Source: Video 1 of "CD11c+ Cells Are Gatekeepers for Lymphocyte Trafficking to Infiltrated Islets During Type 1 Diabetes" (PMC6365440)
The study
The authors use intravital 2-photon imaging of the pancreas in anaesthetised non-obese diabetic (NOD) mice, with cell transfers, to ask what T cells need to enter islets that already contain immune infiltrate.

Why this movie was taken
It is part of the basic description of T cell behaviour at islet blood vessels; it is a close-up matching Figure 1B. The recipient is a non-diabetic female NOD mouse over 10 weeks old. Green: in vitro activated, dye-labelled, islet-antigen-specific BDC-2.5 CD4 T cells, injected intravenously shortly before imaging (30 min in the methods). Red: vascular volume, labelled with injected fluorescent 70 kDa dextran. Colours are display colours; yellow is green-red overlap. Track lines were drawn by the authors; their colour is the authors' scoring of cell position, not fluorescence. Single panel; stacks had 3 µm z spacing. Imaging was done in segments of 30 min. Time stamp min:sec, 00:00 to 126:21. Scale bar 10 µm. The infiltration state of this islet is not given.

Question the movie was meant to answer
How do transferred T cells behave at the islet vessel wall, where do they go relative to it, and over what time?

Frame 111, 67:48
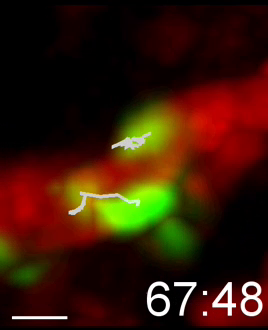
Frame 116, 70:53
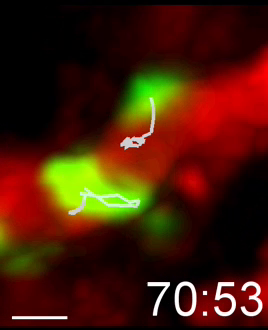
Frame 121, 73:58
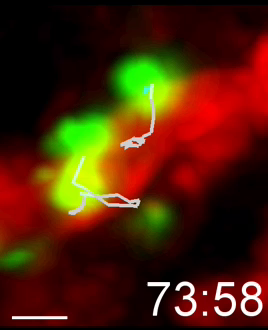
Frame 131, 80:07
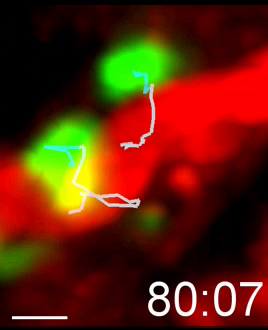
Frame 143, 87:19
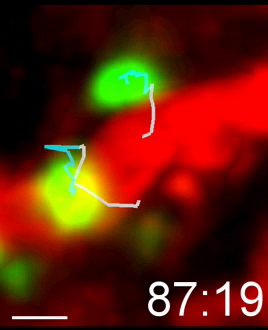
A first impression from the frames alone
A discrete dextran-positive body appears in formerly dextran-poor tissue beside a T cell and persists for about an hour. Frames: small dextran spots lie next to the gap T cell at about 60 min. By 64:43 a round dextran-positive body, a few micrometres wide, sits beside it and stays until 126:21. In the last half hour, curved dextran-positive structures and dark rounded profiles surround it. The notes do not explain it. Inference: it could be a perivascular phagocyte loading with blood-borne dextran, a capillary refilling after a T cell moved away, or local leak outlining cells. The first would place a possible antigen-presenting cell beside the vessel. Established: islet macrophages sit against vessels. A focus shift is a strong alternative, because another vessel at the field edge disappears around 58-60 min.

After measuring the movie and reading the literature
Dextran spot beside islet vessel: probably drifting capillary
A round dye-filled spot that brightens beside one islet blood vessel about an hour into one movie is real, but it starts inside an already dye-filled lobe, moves with its surroundings and later shows a tail, so a small vessel drifting into view is more likely than a cell swallowing dye, although no image stack is available to prove it.

What cannot be tested comes first: no z-stack, myeloid marker or flow measurement is available, so neither a link to a vessel nor uptake by a cell can be shown. The finding is one body in one islet in one movie.

The body is real. After 57 min it is found in 66 of 68 distinct images, against 48 of 606 random positions in the same gap. It is usually 3.1-4.2 um wide. Before saturation its brightness climbs from 0.58 to 0.82 of the main vessel, more than distant tissue does.

Two parts of the description change. The place was not dextran-poor: a dim lobe lay there from the first frame, and the body condensed at its margin. And there are two bodies; the smaller, nearer the T cell outside the vessel, is present in 6-11 of 11 images at 46-57 min, before the stated onset.

The behaviour looks more like fixed anatomy than a cell at work. Both bodies move about 7 um left while keeping their spacing to within 3.2/3.4 px in 61 of 68 images. The same measure against the moving T cell spreads to 9.6/8.1 px at 57-76 min (18 images), compared with 1.5/3.2 for the two bodies. The left half of the field, without either body, shifts by a similar amount. A stalk below the head appears in 24 of 26 images at 100-127 min, but in 3 of 36 at 20-57 min; head and stalk form a hook like a bending small vessel. Another vessel at the field edge fades to almost nothing at 56-64 min and returns.

Several results go the other way. Registration of the top band and whole inner field gives smaller shifts, and an unfiltered version gives none in x. The exited T cell does not clearly move with the bodies. The link to the main vessel is never at full brightness. The body outgrows the main vessel, as loading would, and a still macrophage would also keep its spacing. I therefore put a drifting capillary or side branch at about 60%; a depth change is inferred, not measured.

A phagocyte (about 15%) remains possible: islet macrophages capture injected particles from vessels (PMC5938291), so even this would mostly extend known behaviour. Leak (about 15%) may draw the faint rims around dark cells. Refilling of a plugged capillary (about 10%) is weak, as the T cell lay 8.7-11.6 um away.

Fig 1B shows the body unmarked at 72:00-76:00; no passage read comments on it. Video 2 cannot test it. The raw z-stack would settle it.

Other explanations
Perivascular phagocyte loading with dextran, about 15%. For: islet macrophages sit on vessels and hold blood-borne particles within 10 min (PMC5938291); body/vessel ratio climbs from 0.58 to 0.82 in about 15 min without saturation; a still macrophage would also keep a fixed spacing. Against: it starts inside a dextran-positive lobe; late stalk; no marker. Uptake itself was not tested.
Capillary refilling after a T cell moved away, about 10%. For: the T cell dims as the body brightens. Against: the cell lies 8.7-11.6 um from the body, outside the lobe. Flow was not tested.
Local leak or extracellular dextran outlining unlabelled cells, about 15%. For: faint rims around dark rounded profiles; tissue red roughly doubles. Against: distant tissue rises as well, and the body keeps a 3-4 um outline. Leak could make the rims without making the body.
Bleed-through from green is rejected: the bright gap T cell shows little red on early frames.

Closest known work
Nearest: PMC5938291 (opened, passages read). Islet macrophages anchored on vessels reach into the lumen and capture injected 50 nm particles; practically all contained particles at 10 min. Same: perivascular uptake of blood-borne label. Differs: isolated islets of marked mice, particles and not 70 kDa dextran, no T cell exit. What would be left as new is only the live timing and place beside an exit site, and this movie does not show that the body is a cell.
PMC6365440 (source, opened, passages read): CD11c+ cells next to arrested T cells; no dextran uptake in the passages read.
PMC3009738 (opened, passages read): intravital pancreas imaging with 70 kDa dextran, dendritic cells at microvessels; breathing artefact and tissue drift needed correction. No dextran-loading body in the passages read.
PMC8142941 and PMC5976979: openings only, not opened.

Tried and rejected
Local-peak test at the exact tracked pixel: only 6 of 68 passed, because the tracker lags the peak by design; replaced by the nearest peak within 8 px, with random-position control. Stalk test at 5 um alone: passes 18 of 36 images before 57 min, so it is not specific; only both depths together are used. First lower-right vessel measure: its box reached row 285 while the time stamp starts at row 282, so it was remeasured; the wide-box maximum in a check follows the time stamp and is discarded. Unfiltered full-frame registration: finds no x shift although it recovers a synthetic shift; locking to the fixed image border or drawn tracks is suspected, not shown. Exited T cell as drift landmark: its offset to the body has SD 4.9/6.4 px, barely below the body's own 5.8/7.0, so it neither supports nor excludes drift. Tracks before 57 min wander in the lobe. Frame-to-frame correlations: all |r| 0.24 or less, no positive control. Spot counts over the whole field mostly mark vessel texture. Gap T cell areas at 67 and 70 min merged with other cells. The small spot overlapping the fading T cell could mean dextran in that cell, but the dark ring persists at 100-127 min with no green left, so this is untested.

